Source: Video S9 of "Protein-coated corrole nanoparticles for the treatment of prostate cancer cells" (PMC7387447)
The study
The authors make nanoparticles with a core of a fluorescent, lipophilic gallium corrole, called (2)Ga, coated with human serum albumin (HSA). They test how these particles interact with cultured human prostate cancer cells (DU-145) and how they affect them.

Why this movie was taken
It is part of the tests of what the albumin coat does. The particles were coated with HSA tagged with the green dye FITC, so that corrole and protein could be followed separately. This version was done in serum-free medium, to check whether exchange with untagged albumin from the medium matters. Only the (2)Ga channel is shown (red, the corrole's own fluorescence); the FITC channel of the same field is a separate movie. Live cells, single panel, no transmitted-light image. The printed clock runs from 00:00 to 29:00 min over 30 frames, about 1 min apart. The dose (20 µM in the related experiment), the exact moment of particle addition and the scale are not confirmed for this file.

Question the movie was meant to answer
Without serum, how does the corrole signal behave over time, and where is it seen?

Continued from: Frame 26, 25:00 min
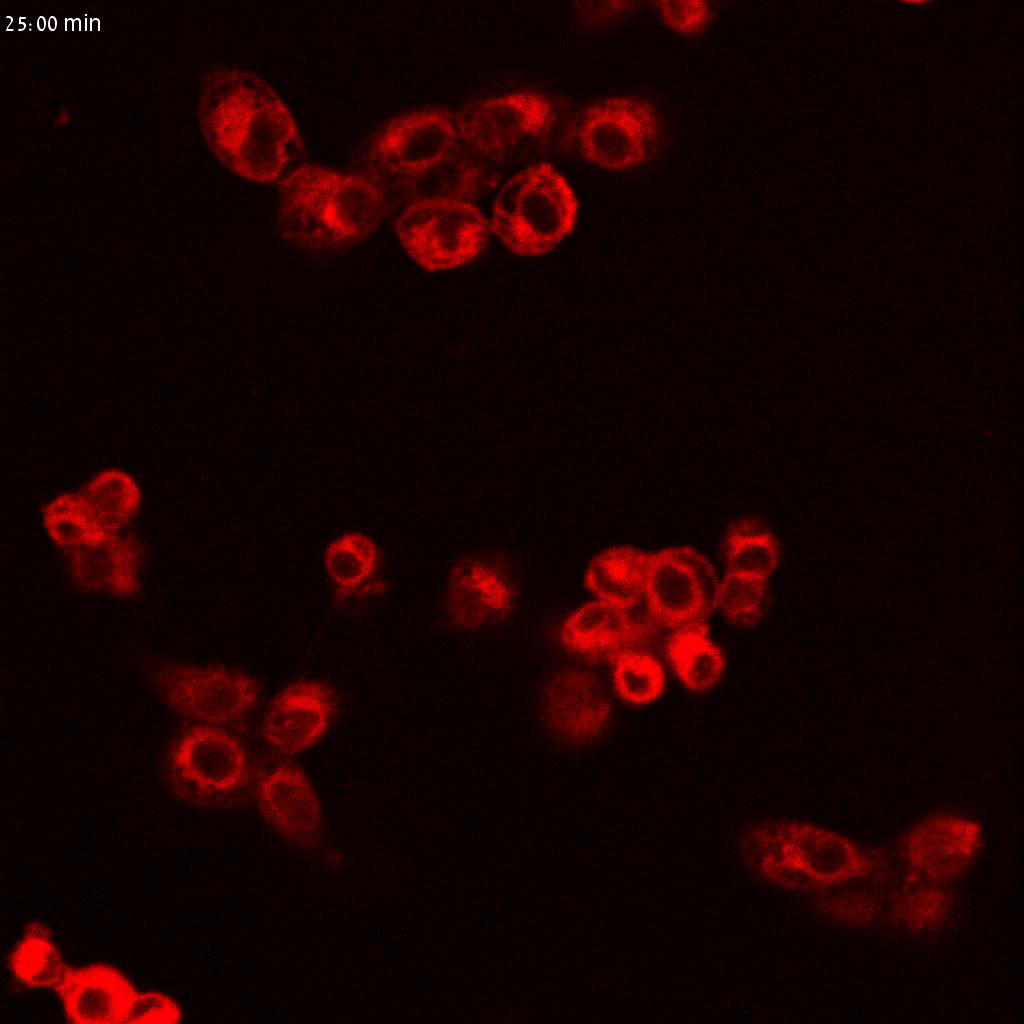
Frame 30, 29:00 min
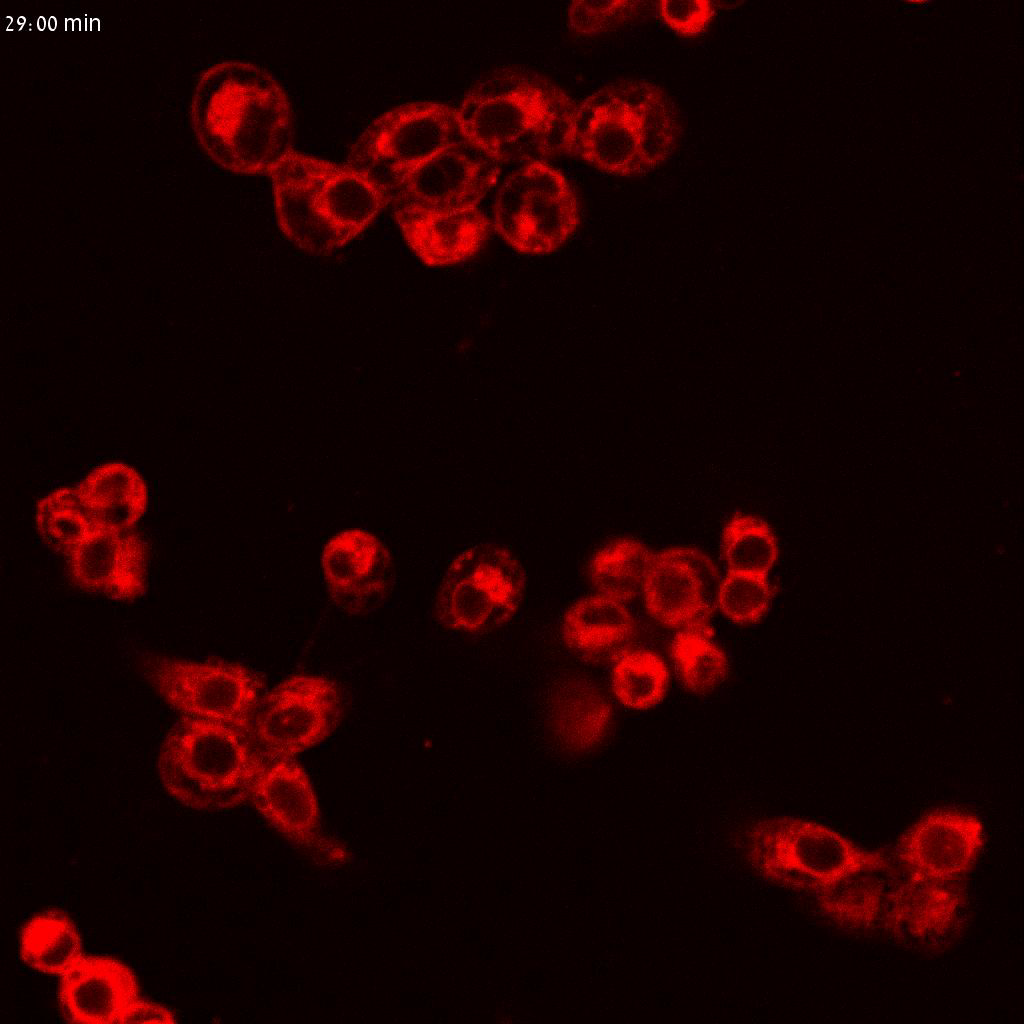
The DU-145 cells end the movie with (2)Ga held in cytoplasmic and surface membranes, while a growing minority have ruptured. In intact cells corrole stays largely excluded from nuclei, and the brightening of flat cells to 29 min matches their deepening albumin-excluding shadows, so a late uptake burst is not supported. Ruptured cells differ: the rounded cell of the upper group keeps brightening, by about half from 25 to 29 min, although its intact neighbours are nearly steady. Breached cells probably let albumin-borne corrole reach fresh membranes, or relieve its quenching.

Swelling of intact cells is convincing. The leftmost upper cell is rounder, with a dark zone separating its bright perinuclear mass from a thin corrole-bearing rim. The isolated cell by the clump reveals similar dark spaces around a clear nucleus. The small isolated cell, joined to the four-cell cluster by a fine thread, has a dim, rimmed lobe that now merges with its body. The former trailing-process cell stays round, with large dark spaces inside.

The collapsed cell near the clump stays shrunken, with a greyer nucleus than its intact neighbour. By 29 min the companion channel shows tagged albumin inside five cells, including the tailed cell of the four-cell cluster and the lowest cell of the left-hand trio, and starting to enter one of the doublet. The round cell in the four-cell cluster still excludes it.

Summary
The albumin coat keeps lipophilic (2)Ga dispersed in water until it reaches DU-145 cells, where corrole probably leaves it and partitions into membrane lipid. At 0 min only faint rims mark a few cells. By 4 to 5 min cells of the upper group fill from the surface inward, and a loaded clump drifts into view. Flat cells load through about 12 to 13 min and then plateau. Later brightening of intact cells follows how much of each cell lies in the imaged slice, not new uptake. Corrole settles in a cytoplasmic membrane mesh around dark nuclei. Injury follows: a trailing process swells into a bleb at 14 to 17 min, a clump cell buds from 18 min, and that first cell is round by 24 to 25, its cross-section having grown from about 9 min by some 80% at 29. Two cells visibly collapse or lose their dark centre at 23 to 24 min. In the companion albumin channel, tagged albumin is excluded from all cells at first, enters the first one at 21 min, and fills five by 29 with a sixth beginning.

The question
The movie answers it largely. Without serum, (2)Ga in cells rises from nearly nothing (0 min) to near its plateau (12 to 13 min), and cells retain it to 29 min with no sustained loss. Location is clear: cytoplasm, strongest around the nucleus, plus surface rims, with nuclei dark in intact cells. Specific organelles are not identified. Uptake occurs without added serum albumin, so serum is not required. The paired albumin channel shows corrole loading intact cells without detectable bulk albumin entry, which argues against uptake of whole particles as the main route; a little albumin in endosomes could be hidden by the bright medium. Albumin entry comes later and marks a broken membrane. Whether serum albumin exchange changes the rate needs a matched serum condition. Dequenching prevents brightness from measuring dose.

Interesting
First, cells swell, form blebs and then rupture within half an hour, as in necrotic death, where swelling drives blebbing and rupture (PMC3513597). The round cell near the clump shows the full order: peripheral gaps at 23 min, collapse and albumin entry at 24. I am confident of the order in that cell, unsure of the cause. Compare dark incubation, illumination without corrole, and empty albumin, with a viability dye.

Second, rounded cells outshine flat ones early. Scaling each cell's signal by the depth of its albumin-excluding shadow removes most of this difference by 13 min, so thickness in the slice explains much of it; intact rounded cells are not grossly leaky. The scaling is approximate. Z-stacks giving total signal per cell would test it.

Third, a crisp ring surrounds the nucleus in some cells at 29 min, notably the isolated cell beside the clump. It suggests corrole in nuclear envelope and continuous ER; moderately sure. Ruptured cells instead show signal over the nucleus or brighten further. Co-stain ER, mitochondria and lysosomes, and repeat at 4 °C or with endocytosis inhibitors to test passive partitioning.

